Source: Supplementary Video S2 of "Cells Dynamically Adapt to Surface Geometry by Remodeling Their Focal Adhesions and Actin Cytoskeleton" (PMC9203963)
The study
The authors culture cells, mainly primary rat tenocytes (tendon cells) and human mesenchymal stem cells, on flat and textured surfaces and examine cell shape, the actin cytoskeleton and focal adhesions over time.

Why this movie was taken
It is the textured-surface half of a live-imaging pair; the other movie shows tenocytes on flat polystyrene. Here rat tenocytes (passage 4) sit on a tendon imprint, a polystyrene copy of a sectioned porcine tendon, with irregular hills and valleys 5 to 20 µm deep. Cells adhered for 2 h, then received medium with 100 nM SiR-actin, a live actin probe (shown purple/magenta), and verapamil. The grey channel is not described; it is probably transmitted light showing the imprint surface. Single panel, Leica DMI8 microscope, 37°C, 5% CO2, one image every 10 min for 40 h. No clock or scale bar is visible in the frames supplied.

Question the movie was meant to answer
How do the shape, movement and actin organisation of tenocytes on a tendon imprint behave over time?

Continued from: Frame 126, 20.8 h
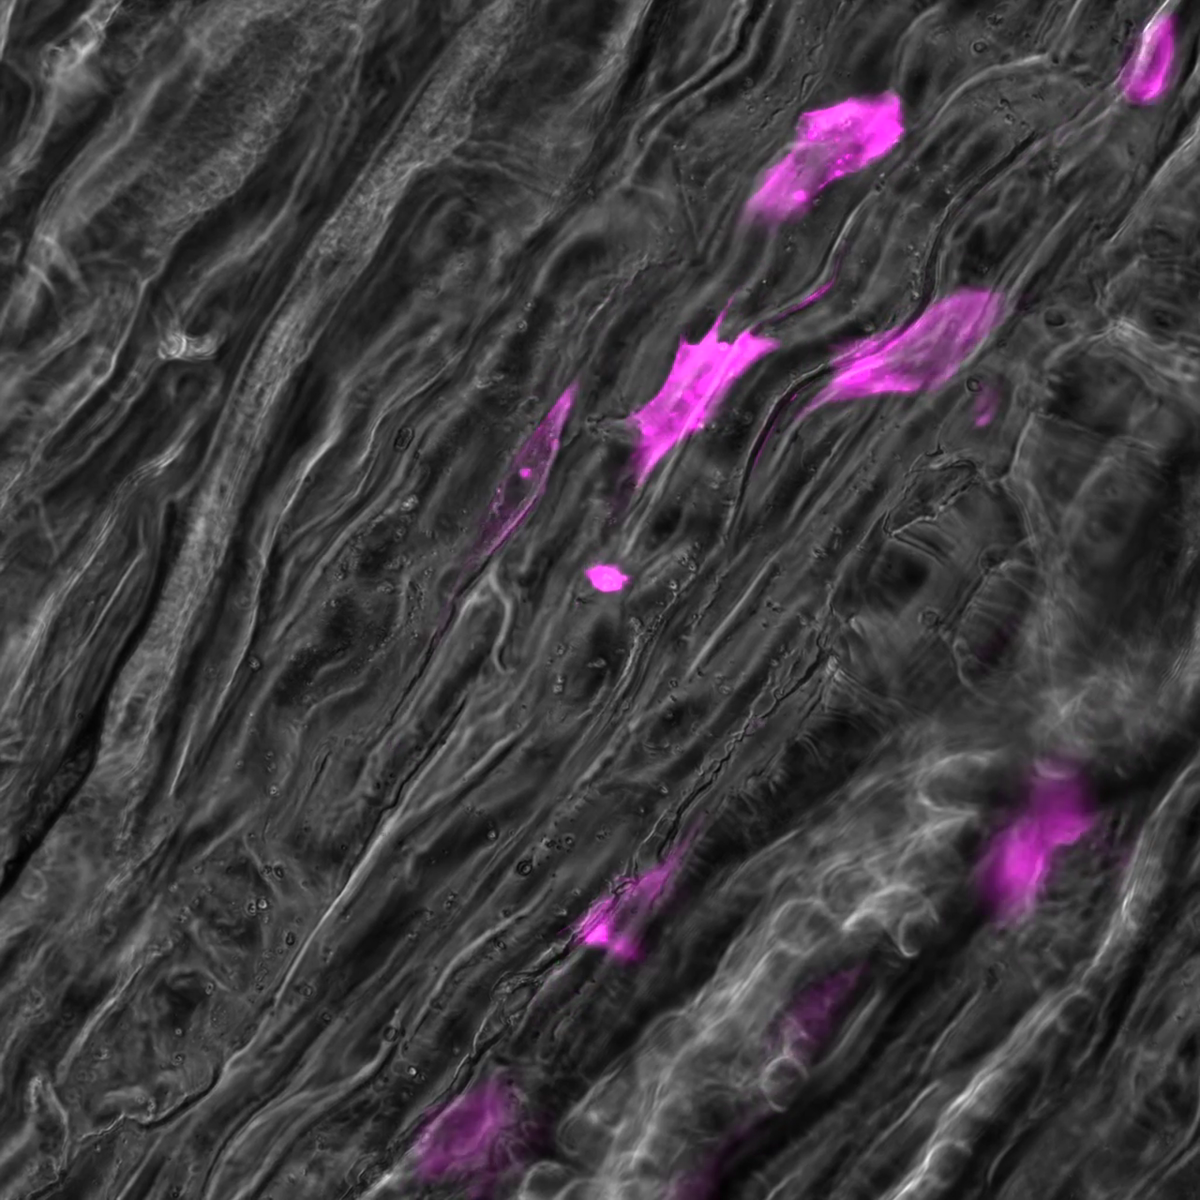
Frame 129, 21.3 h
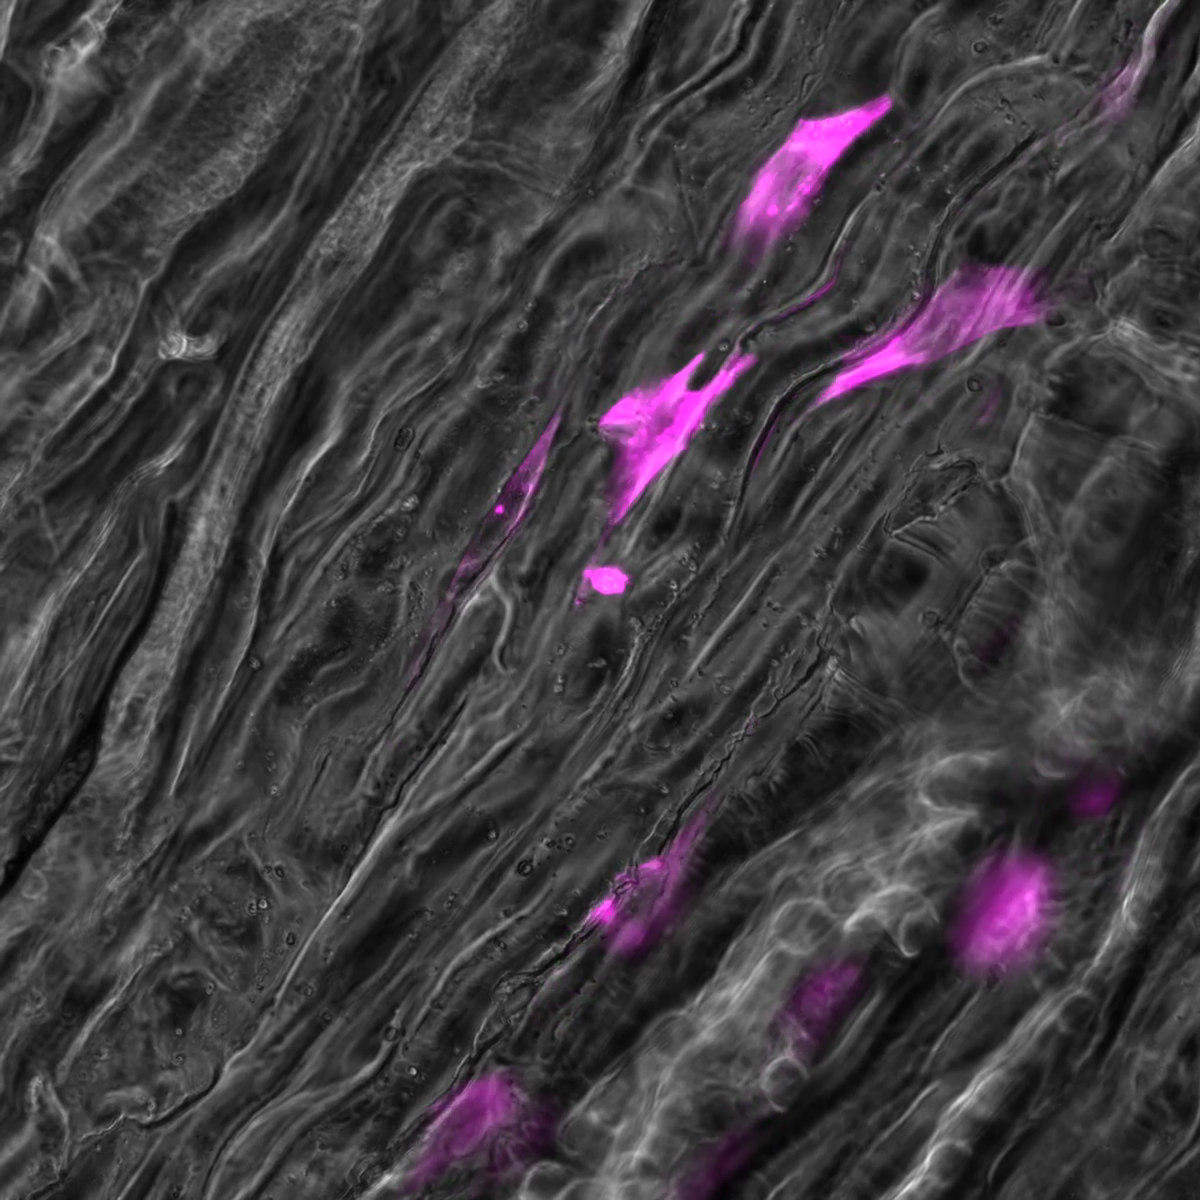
The two sister tenocytes now both head down the relief, so the upper one has reversed its initial retreat from its sister. Its lower end advances while its upper edge draws in to a taper. The lower sister loses most of its rear spikes, leaving two prongs around a bare gap, probably the last adhesions under tension. Its tip thins along the groove and reaches the abandoned fragment by 21.3 h. From 21.0 h it also pushes a lobe out of its flank, so the relief biases protrusion without confining it to the ends.

The central cell fans forward up the ridges as its lower end narrows into a tail, with streaks converging there as if pulling on a shrinking anchor. Actin traces persist behind it on the curved ridge.

The blurred cell stretches into a dumbbell, then resolves into a large and a small body by 21.3 h. Such inequality suits a left-behind piece better than division, though defocus may hide a link. The top cell fades to a sliver, probably leaving view or flattening.

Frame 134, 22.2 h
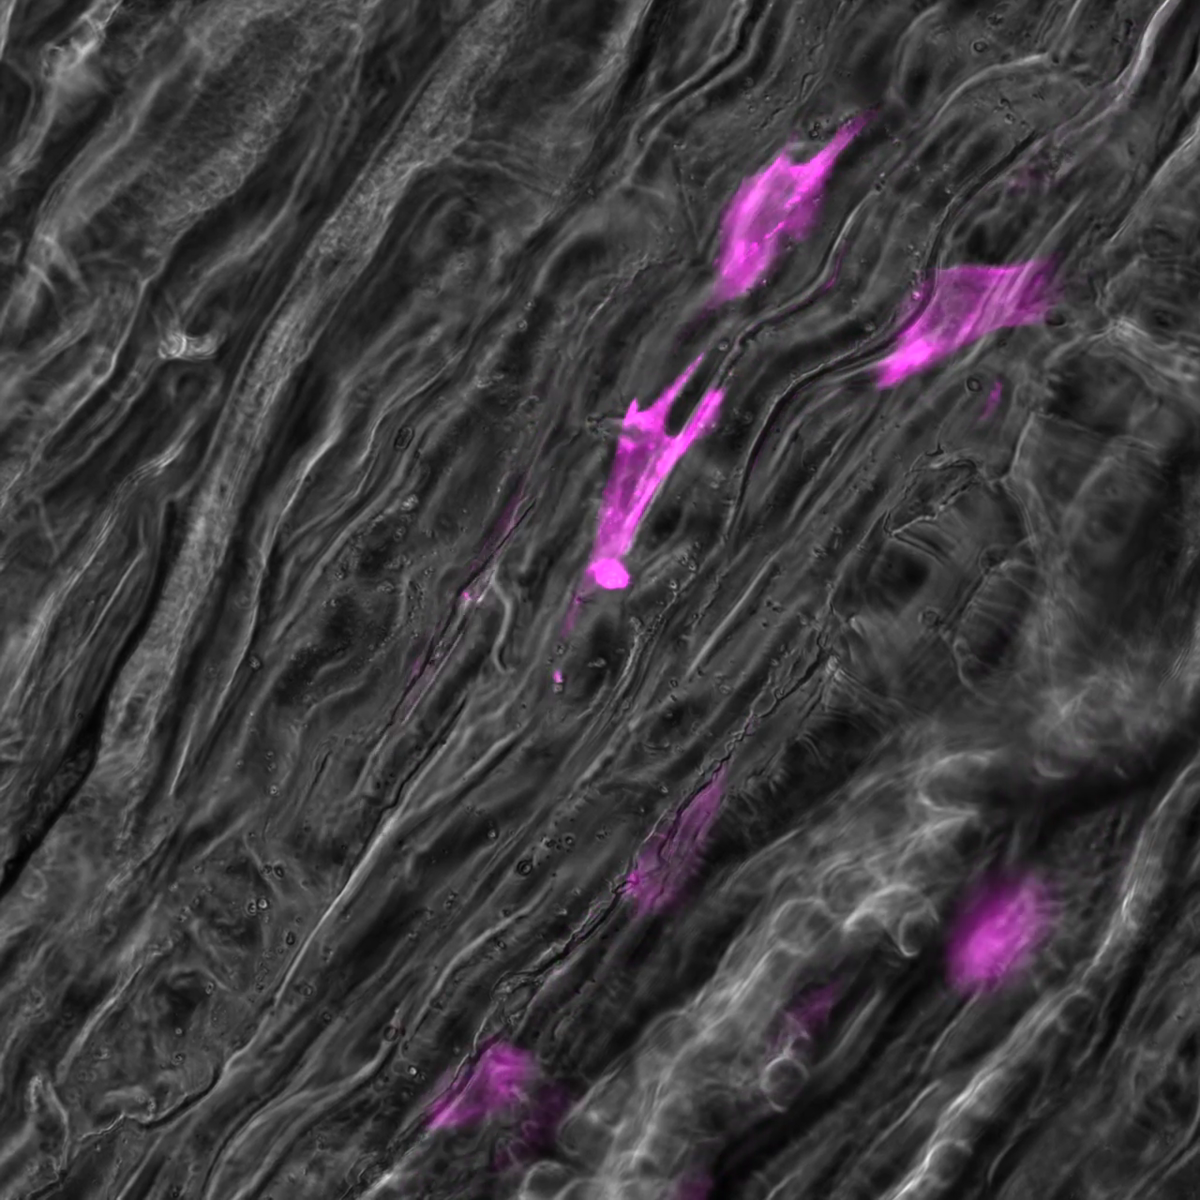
Both sister tenocytes keep moving down the relief, and in each the front advances while the rear stays pinned. The lower one draws its two prongs longer around the bare gap, then pulls in its flank lobe by 22.2 h, so the sideways protrusion did not last. Its body narrows onto the groove and meets the abandoned fragment, and a thin actin process appears beyond it, probably the cell's tip passing by. The upper sister drags a tapering tail with concave edges, as expected of contraction against lasting rear adhesions.

The central cell's tail thins to a thread by 21.7 h and is lost by 22.0 h, while its front barely moves, so the cell shortens by rear release. The lower-left migrant slides down its groove as a faint spindle, carrying its bead along. The upper of the lower-edge pair lets go of its bright rear point and elongates up the crease.

The blurred cell's small companion fades by 21.7 h, so it was more likely a retracting process or a defocused part than a left-behind piece.

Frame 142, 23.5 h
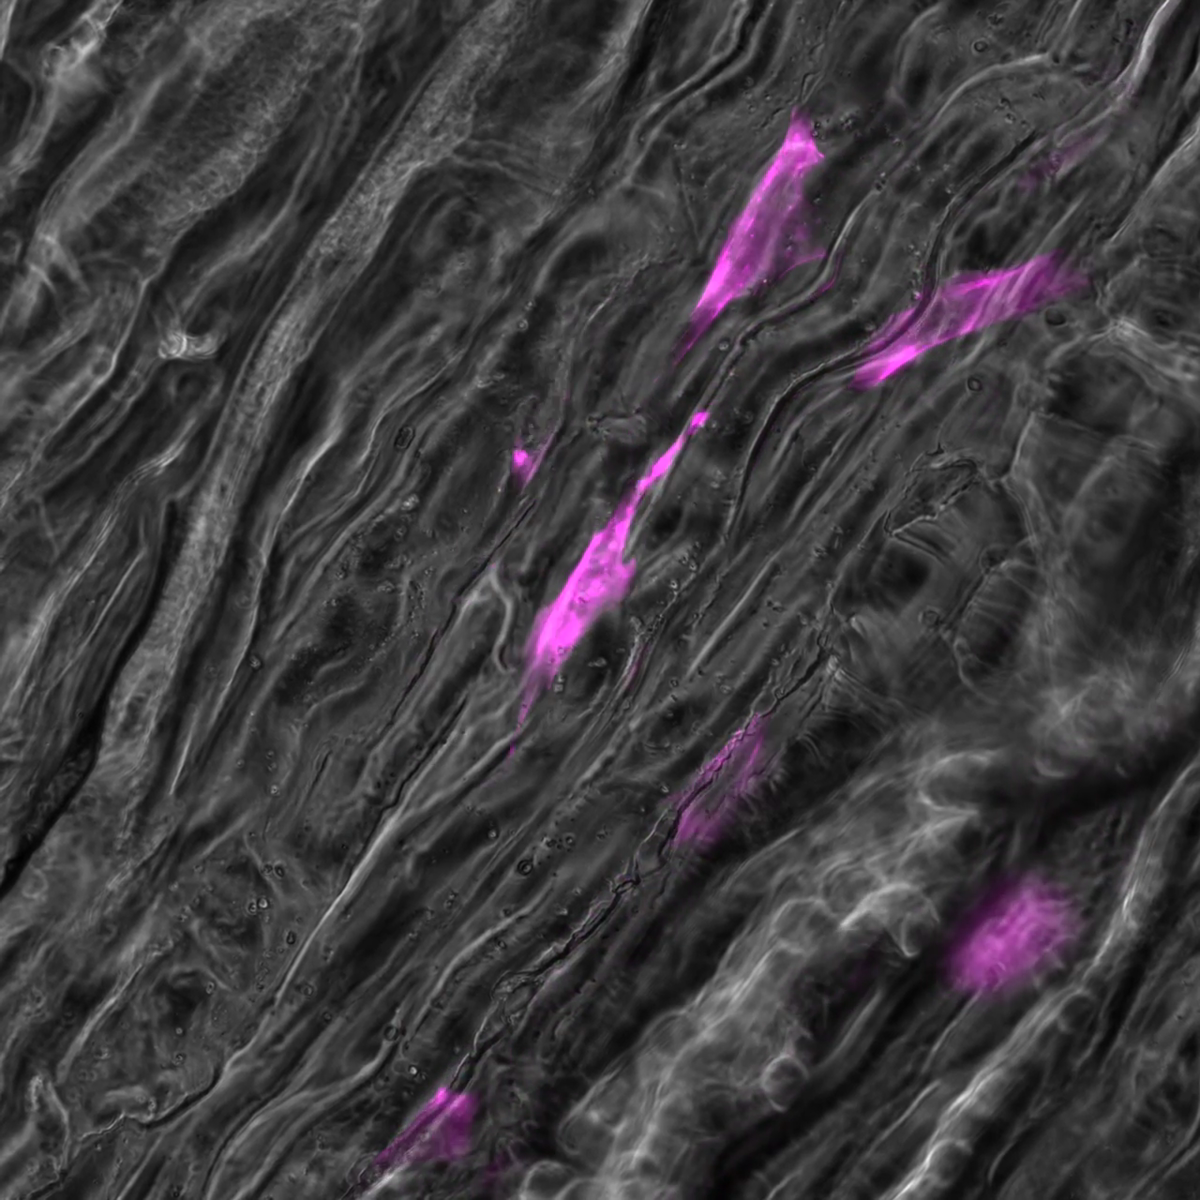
The lower sister tenocyte completes its rear release one prong at a time. The left prong thins to a thread and is lost between 23.0 and 23.2 h, while the right one stays pinned and stretches into a long, bead-tipped tail. As the body slides down the groove it narrows to a spindle, so losing the off-axis anchor improves its alignment, probably because contraction now pulls along one line.

The upper sister stops advancing. Its old tail is pulled in by 22.3 h, then from about 22.8 h it extends both up and down the relief, with a brief flank point. The central cell lengthens into a slimmer spindle with actin streaks along its axis.

The abandoned fragment first merges with the lower sister's outline, then at 23.0 h a body of nearly the same brightness lies beside that cell, so the sister most likely pushed it aside as it passed. By 23.2 h the body is gone. The faint lower-left migrant has turned back up its groove next to that spot, with its own small bead, and brightens briefly at 23.3 h; it may have picked up the fragment, though simple detachment is possible. The lower-edge pair keeps parting along the crease.

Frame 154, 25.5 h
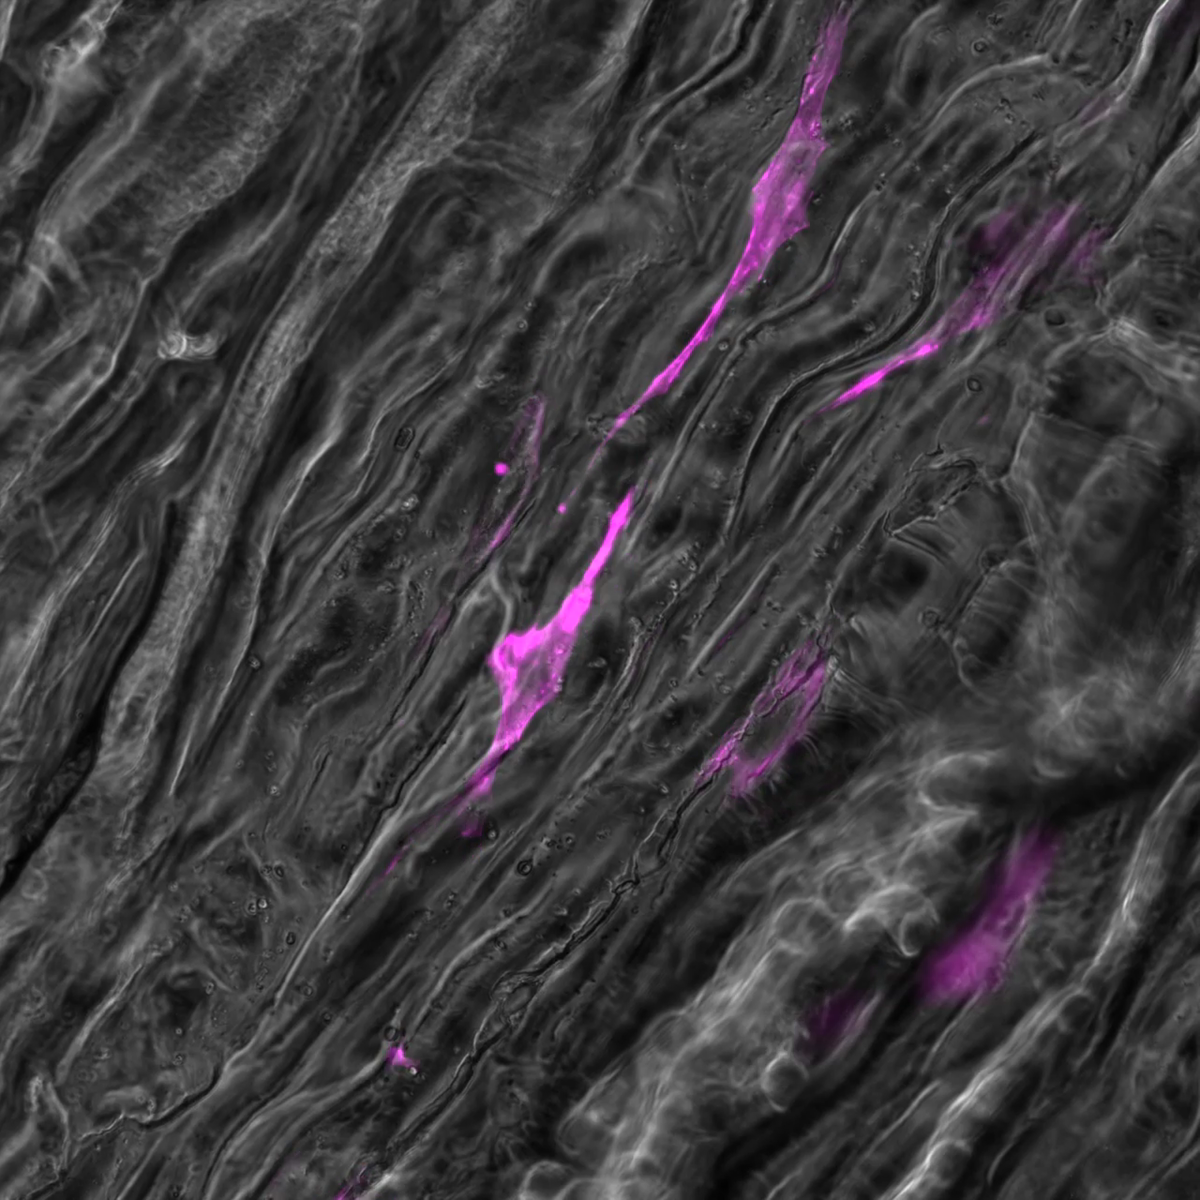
The two sister tenocytes take opposite shapes on the same ridges. The upper one stretches at both ends into a long, slender spindle, a tug-of-war that probably leaves it little net drive. Its lower process grows close to the lower sister's tail by 24.5 h, though contact is unclear. That tail releases in two steps, by 23.7 h and after 25.2 h, with a blunt tip holding between, as if it re-anchored under tension. Meanwhile the lower sister's body widens into a corner and sends a thin process down the groove, so its narrowing was temporary.

The central cell draws its lower end into a narrow, actin-rich spike while its upper part dims into parallel streaks, partly through defocus. The lower-left migrant probes upward to 23.8 h and shortens, then by 25.5 h is a faint, thin spindle drawn out both ways along its groove, with the bead at its flank. The lower-edge pair keeps separating, the upper one showing actin along its margins. The blurred cell, large and round for hours, elongates from about 24.8 h along the trough beside the tall ridge.

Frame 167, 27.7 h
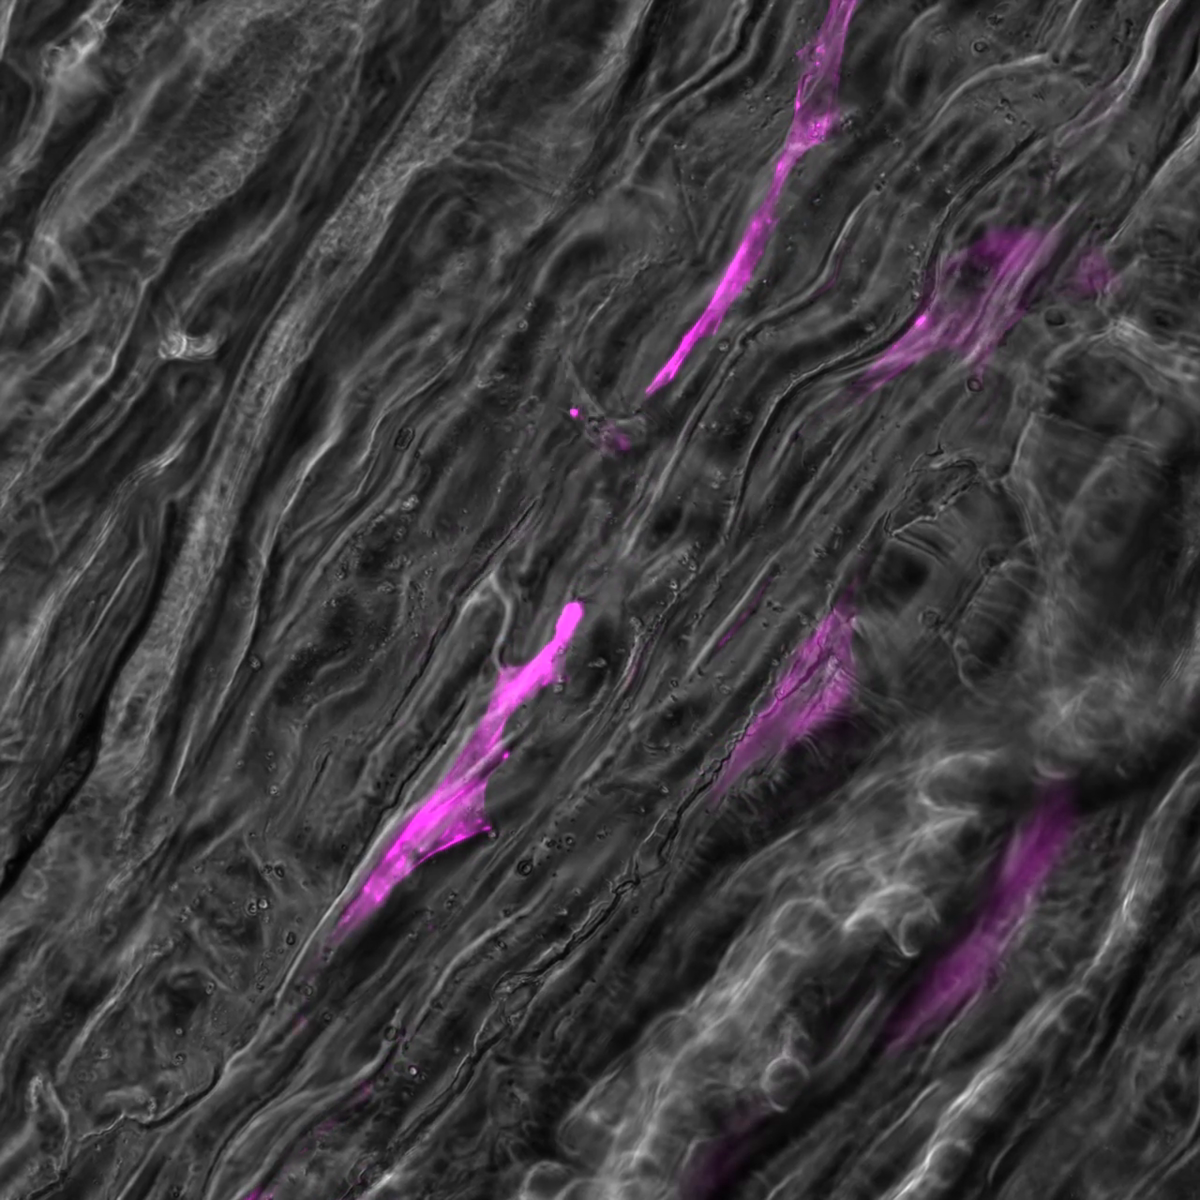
The lower-left migrant divides. Its long, faint spindle rounds within one imaging interval at 26.0 h and is a mottled ball at 26.2 h. At 26.3 h bright actin crosses its middle, as expected of a cytokinetic ring, and by 26.5 h it has become two touching spheres, one carrying the bead. No chromosomes are labelled, but this sequence is hard to explain otherwise. By 26.8 h both respread: one lies thinly along the groove, while the bead-bearing one crosses the relief and sits, rounded again, near the upper sister at 27.2–27.5 h. Both hold little probe, so their outlines are incomplete.

The lower sister completes another cycle of stretch and release. Its front slides down the groove while its rear stays pinned, drawing the tail to a thread by 26.2 h. The tail lets go between 26.7 and 26.8 h, recoils into a blunt knob and is slowly reeled in. The off-axis corner is reduced to a thin prong, then absorbed. The concave flank between spikes suggests actomyosin tension across lateral adhesions. The upper sister withdraws its lower process by 26.8 h and stays a spindle.

The central cell's actin-rich spike opens into a dimmer fan. The upper daughter of the lower-edge pair fills out along the crease, and the blurred cell lengthens along its trough.

